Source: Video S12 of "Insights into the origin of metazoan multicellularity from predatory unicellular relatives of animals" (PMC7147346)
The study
The authors isolated single-celled relatives of animals from freshwater, grew them as clonal cultures, and described their cell forms, behaviour and life cycles by light and electron microscopy. This movie shows Syssomonas multiformis (clone Colp-12), from a freshwater pool in Vietnam. Cultures were kept with the flagellate Parabodo caudatus and the bacterium Pseudomonas fluorescens as its food, so other cells and bacteria may be in view.

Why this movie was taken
It is part of the basic description of the forms that Syssomonas takes in culture. Live, untreated cells were observed at 22 °C by transmitted light; no stain or fluorescent marker is mentioned for this movie, so brightness and colour are optical only. There is one panel. The first and last frames differ strongly in look, so the file may join more than one shot or magnification. The first frame has a black scale bar with no printed length. No clock is printed in these frames, and the frame interval and playback speed are not given.

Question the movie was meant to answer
How are the Syssomonas cells placed relative to one another, how do they move, and does this change over time?

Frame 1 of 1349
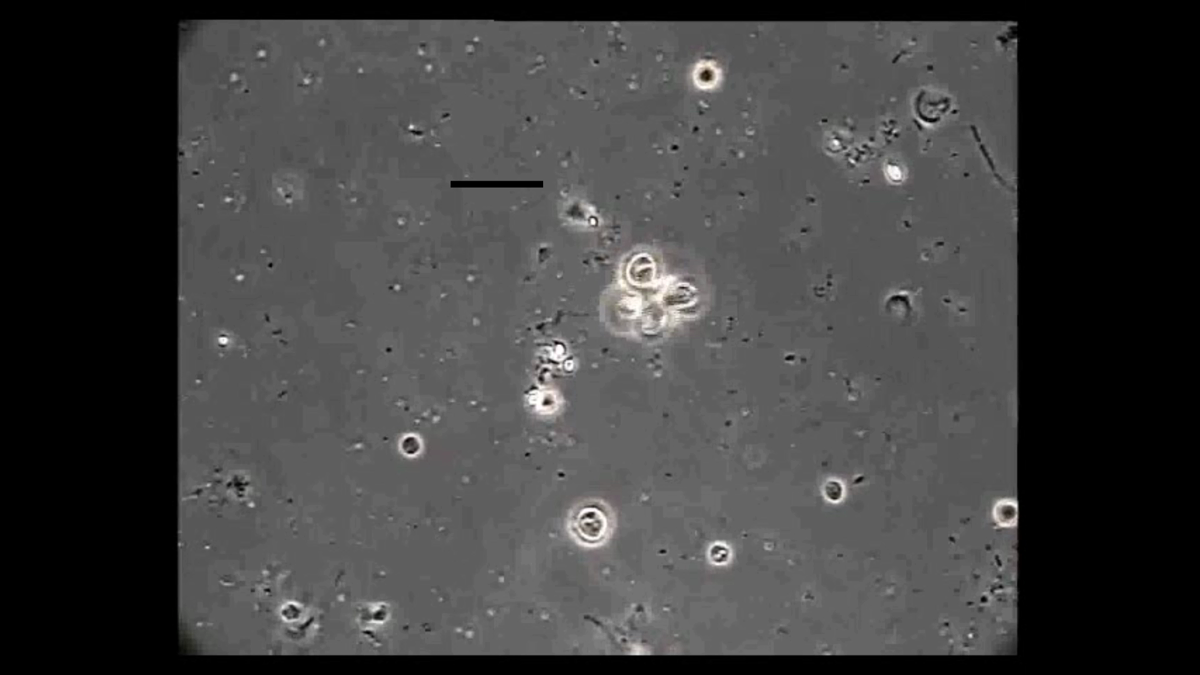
Syssomonas multiformis is a predatory protist from a lineage close to animals, so the way its single cells come to associate bears on how animal multicellularity arose. Other work describes a naked, rounded swimmer driven by one posterior flagellum, which can also turn amoeboid, encyst or join other cells. It engulfs or sucks out other flagellates such as Parabodo, while Pseudomonas feeds that prey. Associations include loose aggregates and rosette-like groups with flagella pointing outward; they can form when separate cells meet, whereas incomplete separation after division would be another route to a group. The movie asks how the cells are arranged, how they move, and whether the association lasts.

At the start, most rounded cells are solitary, but about four sit pressed together in a compact cluster at mid-field, each keeping its own phase-bright outline, so they look attached rather than fused. They are probably Syssomonas. One large solitary cell nearby, with a double outline and granular contents, could be a resting cell or a cyst. The smaller round cells may be Syssomonas or Parabodo, and the scattered dark rods are probably bacteria. Flagella are not resolved, and a single frame cannot show whether the cluster is swimming, nor whether it arose by aggregation or by division.

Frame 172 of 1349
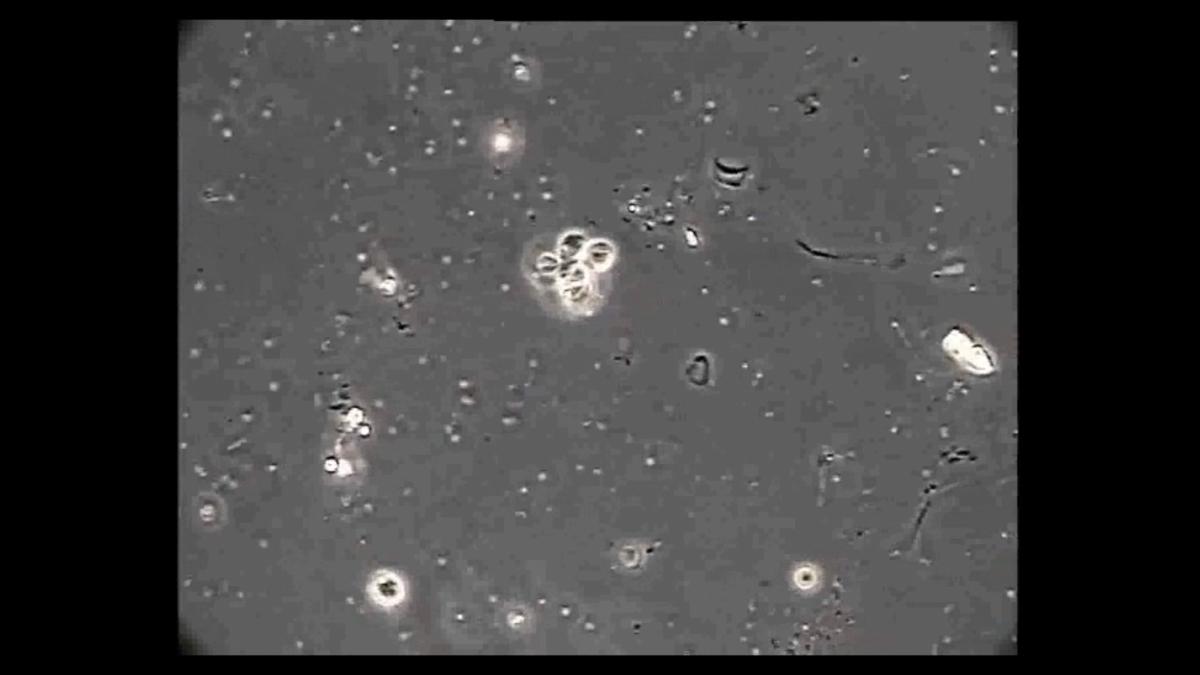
The cluster is swimming as one unit, while free cells cross the same field far faster. Against debris that stays put, the cluster ends roughly 70 µm away, nearly twice its own width, and it turns over as it goes. The whole-field shift late in the interval is stage movement and does not account for this; resting cells keep their spacing, so a current is unlikely. The drive is probably the members' own flagella, unresolved; beating in different directions without coordination, they would give this slow, rolling progress.

At least three solitary cells, probably also Syssomonas, swim through at other depths. The two that can be followed cover about 7–8 µm per frame, some ten times the cluster's pace along its path. One passes about one and a half cluster widths away without joining. Another stops against a small resting cell for about fifteen frames; a thin dark line trailing from it in one frame may be its flagellum, though a bacterial filament is possible. A swimmer then leaves and the resting cell remains, so neither capture nor lasting adhesion is seen.

The clustered cells stay attached throughout, with separate outlines, so the adhesion withstands swimming. Turning shows at least five of them, the extra one probably hidden at first, since no cell joins. At about 13–15 µm each against the labelled 40 µm bar, they fit Syssomonas.

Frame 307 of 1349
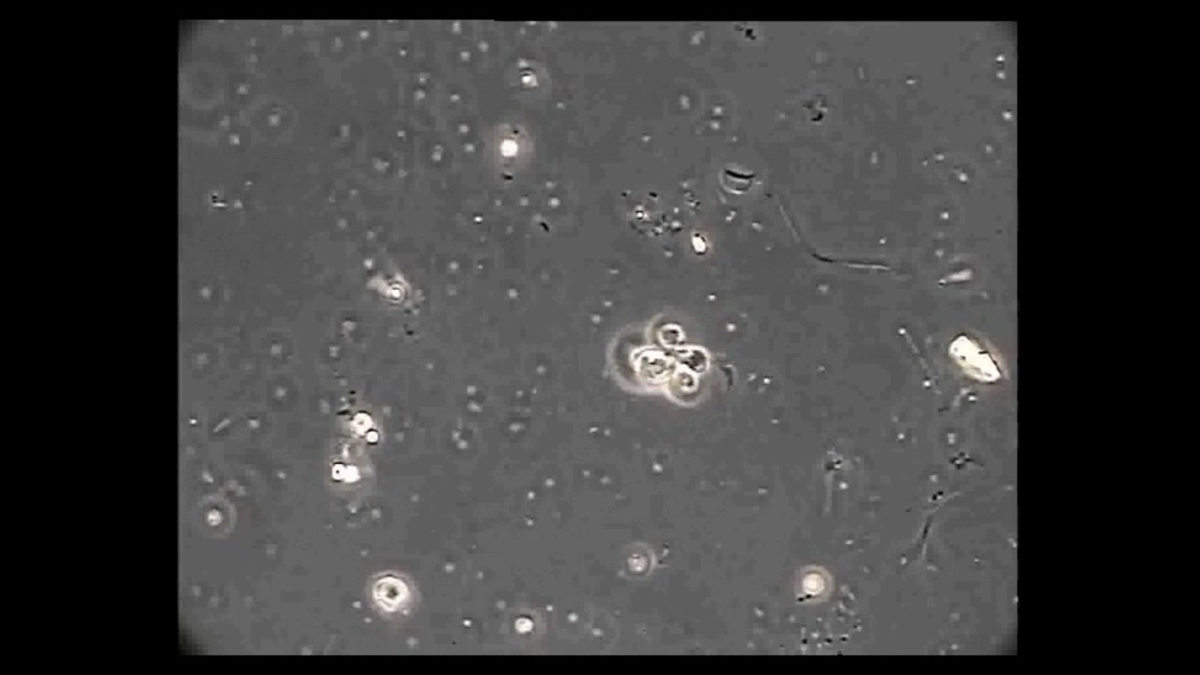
The cluster keeps swimming and tumbling as one body, now clearly in three dimensions. Relative to stationary debris it ends about one and a half cluster widths away, but its path bends: it advances, swings round, then partly doubles back. Midway, the debris blurs strongly while cells of the cluster stay sharper, so the group has probably left the debris plane before returning near it. That argues against crawling on the glass. Uncoordinated flagella on differently oriented cells would explain the wandering course, though none is resolved.

Different faces show several cells around a common centre, a rosette-like arrangement, and the group stays together with no cell seen joining or leaving. It also meets a small particle, which may have been nudged aside. The solitary rounded cells around it remain in place. A large, faint ring drifts past below them in the second half, probably another free cell swimming well out of focus; it does not approach the cluster.

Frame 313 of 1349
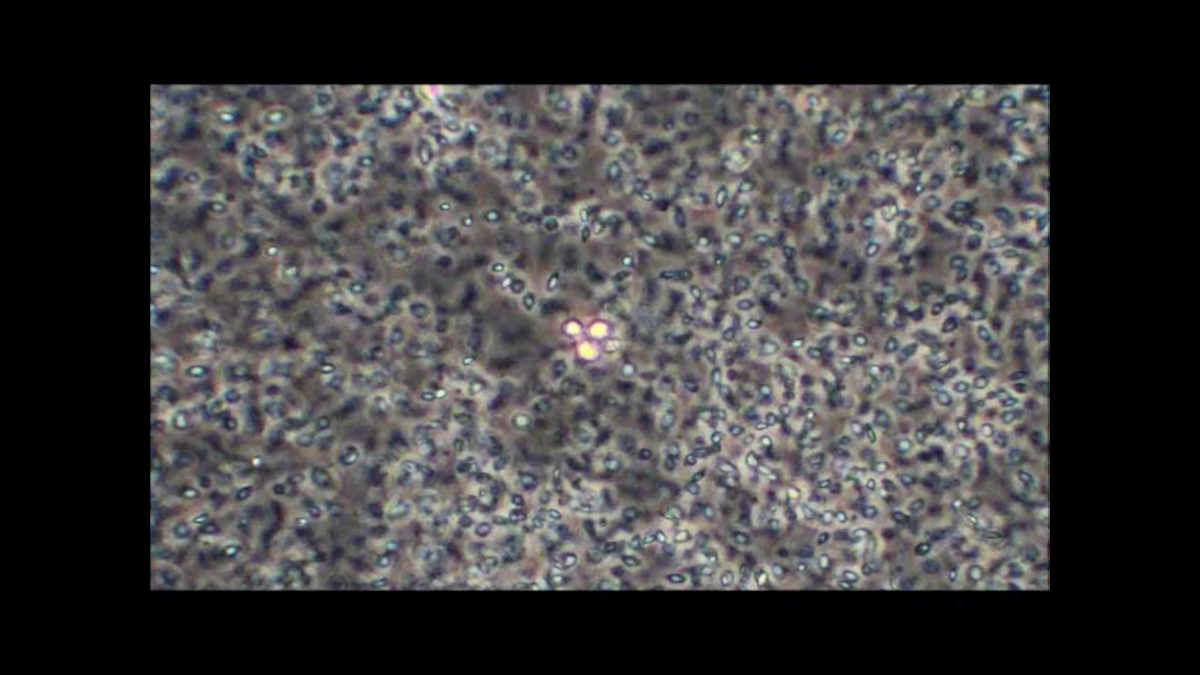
The first cluster was still intact when its shot ended. The film then cuts to a different field, so the sudden crowding is not growth, and these cells cannot be treated as the same group later on.

In the new field, three bright, rounded cells touch in a compact triangle, with perhaps a fainter fourth beside them. They are probably a small Syssomonas cluster. Their strong brightness suggests thick cells lying out of the plane of their neighbours, so it says nothing about their physiology. Around them lie hundreds of much smaller oval to pointed cells, probably Parabodo prey, which would make this a well-fed culture in which predators can associate amid abundant food. Prey look sparser on one side of the cluster, but uneven settling or focus explains that as well as feeding does.

No flagella are resolved, and the new shot is too brief so far to show whether this cluster swims or how it formed.

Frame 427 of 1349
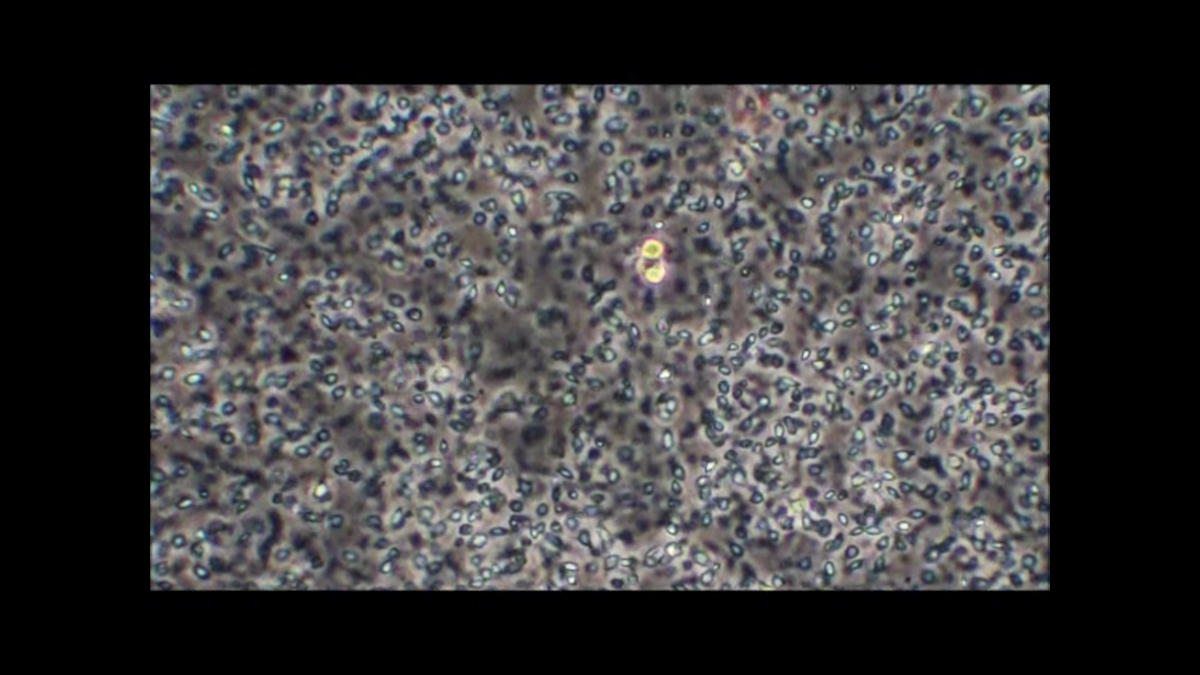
The second cluster is swimming too, and it rolls as it goes. Against patches in the prey layer that stay put, it travels about two of its own widths, mostly early on; it then lingers and turns almost on the spot. The open triangle of three cells becomes a tight row and ends as two cells in line, but no cell is seen drifting away, so a third is probably hidden behind them. Attachment therefore appears to hold through the turning.

Midway, focus moves to the cluster and the prey blur, which places the group outside the prey layer and supports swimming rather than crawling. At that focus at least three rounded cells keep separate outlines, so they adhere without visible fusion. One holds a dark round inclusion, possibly a food vacuole. Flagella pulling in different directions could explain the rolling and stalling, though none is resolved. No prey is seen being captured, and the faint fourth cell remains unconfirmed.

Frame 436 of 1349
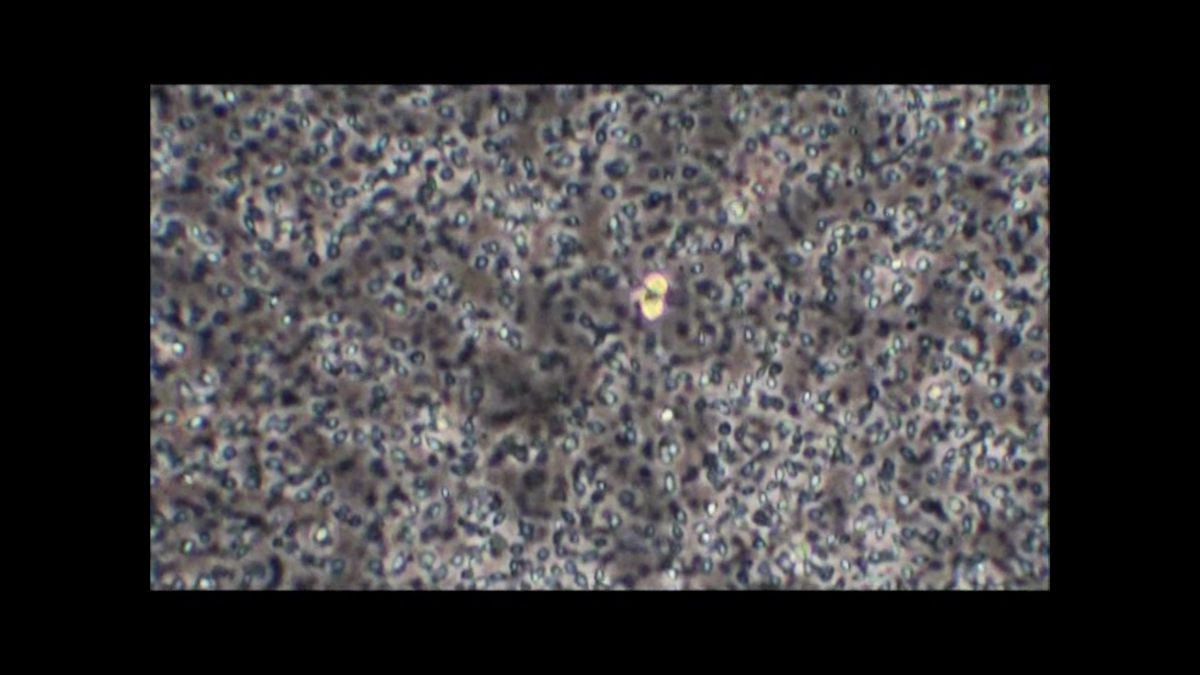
The cluster is rolling almost on the spot and still holding together. Most of its apparent travel is shared by the whole prey layer and is therefore stage movement; relative to that layer it moves only about half a cell diameter.

As it turns, the lower of the two visible cells first shows a doubled outline, then broadens into what look like two bodies side by side, before the group returns to two main cells in line with a dark gap between them. This supports the earlier inference that a third cell was hidden behind the others rather than lost, and it makes cell division a poor explanation, because the extra outline appears and disappears with the turning. Turning with so little progress would fit flagella on attached cells pulling against one another, though none is visible.

The prey layer keeps its arrangement while blurring as focus shifts, so the softer outlines are not evidence of the cells merging. No capture is visible.

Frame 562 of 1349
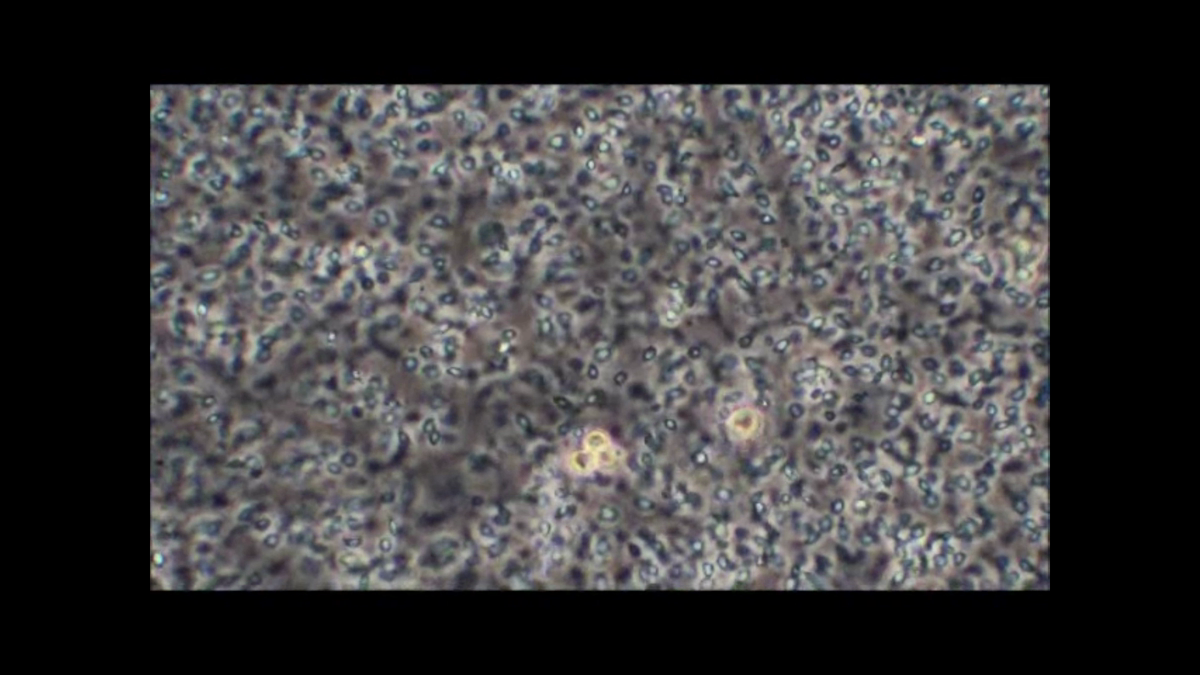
The cluster turns its three-cell face back into view, confirming that the third member had been hidden rather than lost. The cells appear first as a triangle, then as the same triangle turned to another angle; midway they tip to show only two, and finally three touching outlines return, so attachment outlasts the rolling. The dark gaps seen early need not mean separation: out of focus, each rounded cell acts as a lens and shrinks to a bright spot. Against the dark patch in the prey layer, the group moves away by about one of its widths, then partly returns, a wandering course that again suits flagella pulling in different directions.

A solitary rounded cell, probably another Syssomonas, approaches to just under two cluster widths, then draws slightly away. It moves relative to the prey layer too, so it is swimming. A second, fainter free cell swims in and passes this solitary cell at about one and a half cell diameters, then continues to its far side without adhering. The cluster keeps its three cells, which argues against a shed member, and neither free cell joins. The solitary cell's dark contents could be a food vacuole, though no feeding is seen.

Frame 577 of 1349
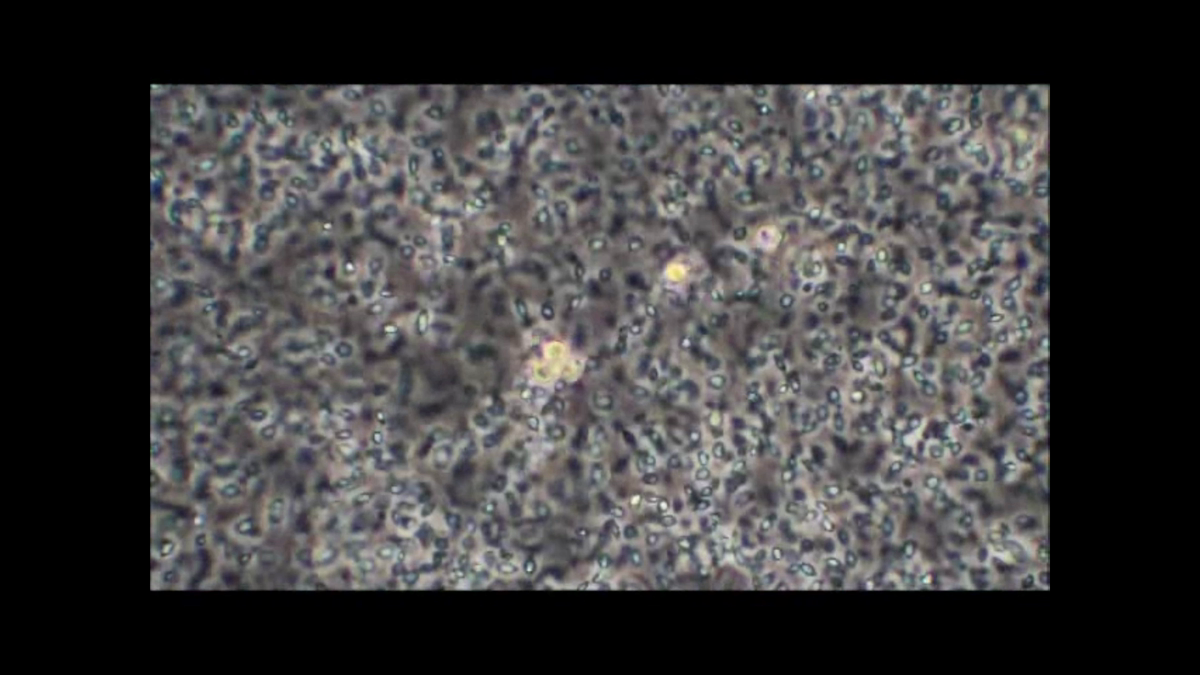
The three-cell cluster stays attached while two free cells, both probably Syssomonas, meet near it and part again. A fainter second body appears beside the solitary cell, stays little more than one cell diameter away between centres, and then separates to about three diameters. Rapid stage movement blurs that moment, but it cannot change the spacing between the cells, so at least one of them is swimming.

The second body is probably the swimmer that had already passed this cell shortly before, now back from another depth, as its faint, defocused outline suggests. Division is therefore a poor explanation, and the first cell's apparent shrinkage is probably a focus effect. If the two truly touched rather than passing at different depths, brief contact was not enough to make them adhere; sticking may need longer contact or a suitable cell state.

Relative to the prey layer, the cluster drifts less than one of its widths and largely keeps its triangular face in view, so it is rolling less than before. Neither free cell joins it.

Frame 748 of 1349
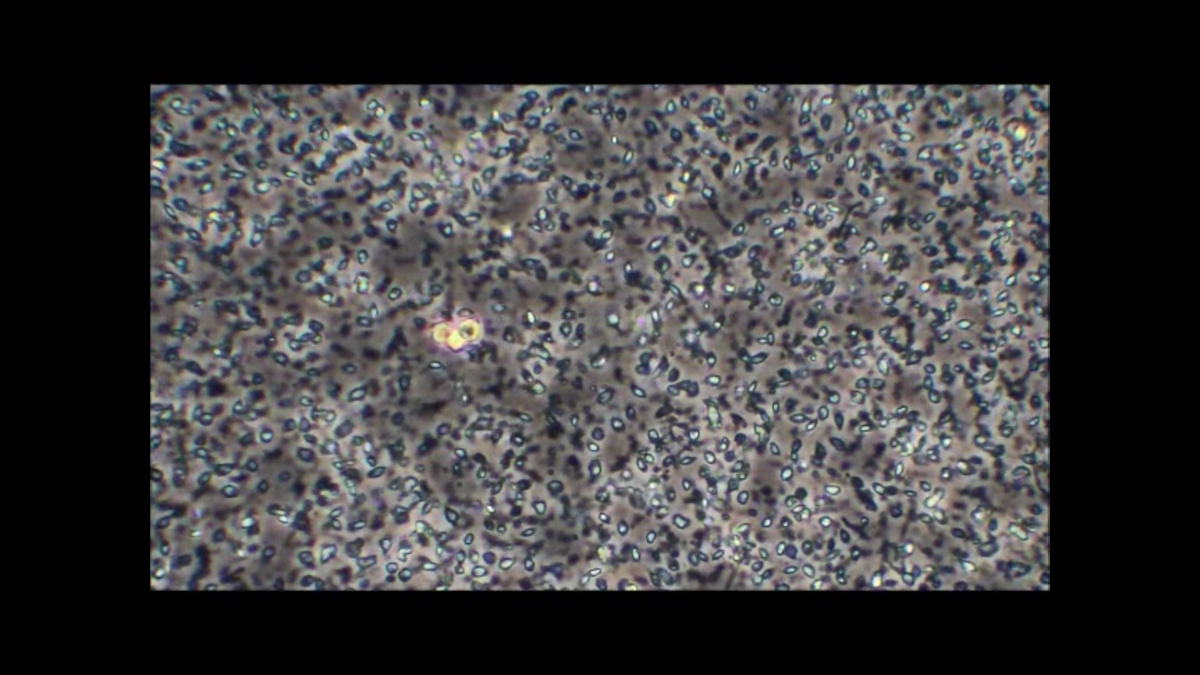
The three-cell cluster stays together and slows almost to a standstill while the free cells leave. One free cell passes around it at about two cluster widths, from one flank to the other, and is then lost from view; its changing position relative to the cluster shows independent swimming, whatever the stage did. The second free cell first draws farther away and is also lost. Neither joins, so even repeated proximity does not lead to recruitment here.

The cluster first travels about one and a half of its own widths while the prey layer stays put. It later holds its place but still turns: a triangle narrows to two visible cells, then reopens to three, ending as a shallow row. The members' flagella probably still turn the group but largely cancel one another's forward push, though none is visible.

At least two cells contain dark inclusions when best focused, possibly food vacuoles. As focus settles on the prey, the cells look smaller and brighter, which is not real shrinkage. The prey layer keeps its arrangement, and no capture is seen.

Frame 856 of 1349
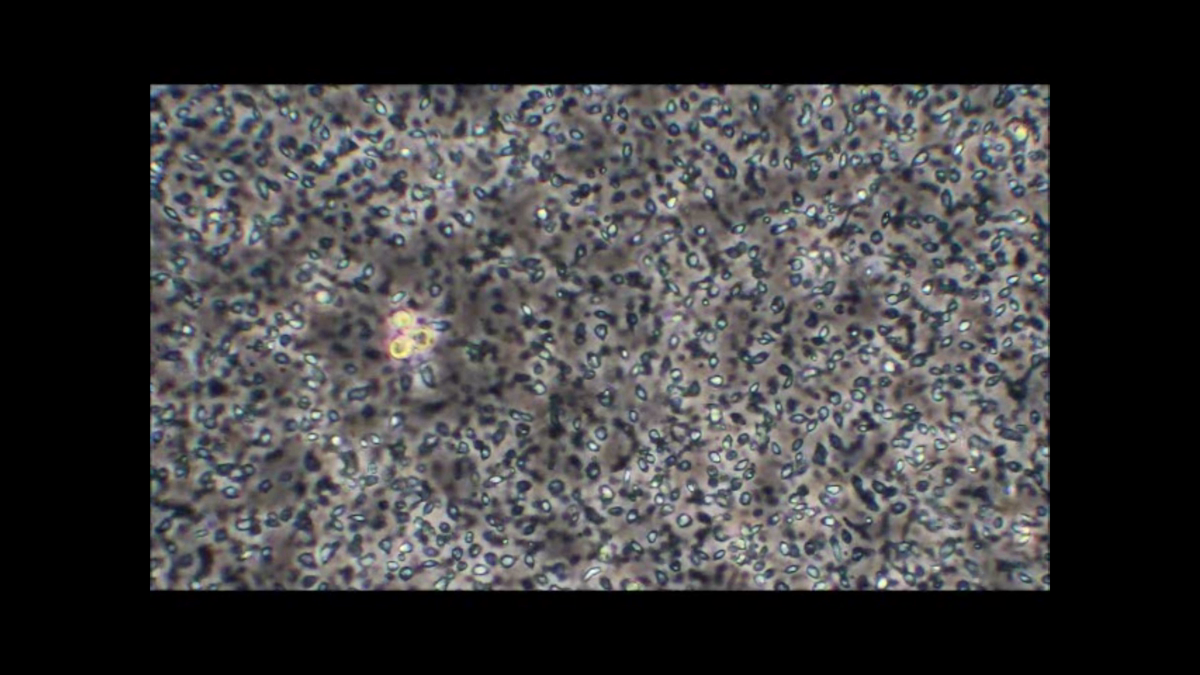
The three-cell cluster ends its near-standstill and travels again as one body, first holding its place, then swinging along a shallow arc to finish about one cluster width away. The prey layer stays put throughout, so neither the stage nor a current moves it. The earlier stall was therefore a pause, probably a passing balance between flagella pushing in different directions, with a net push returning as the group turned. No flagellum is visible.

The turning has two phases. The shallow row tips to show an open triangle, which then rotates in plane by very roughly 30°. The cell with the darkest inclusion stays beside the same two partners, so the cells keep their places like a rigid body rather than sliding over each other. Adhesion thus holds their arrangement as well as their contact.

The open face shows three similar-sized rounded cells with separate outlines, making the suspected fourth member less likely. No cell joins, leaves or divides, and no prey capture is seen.

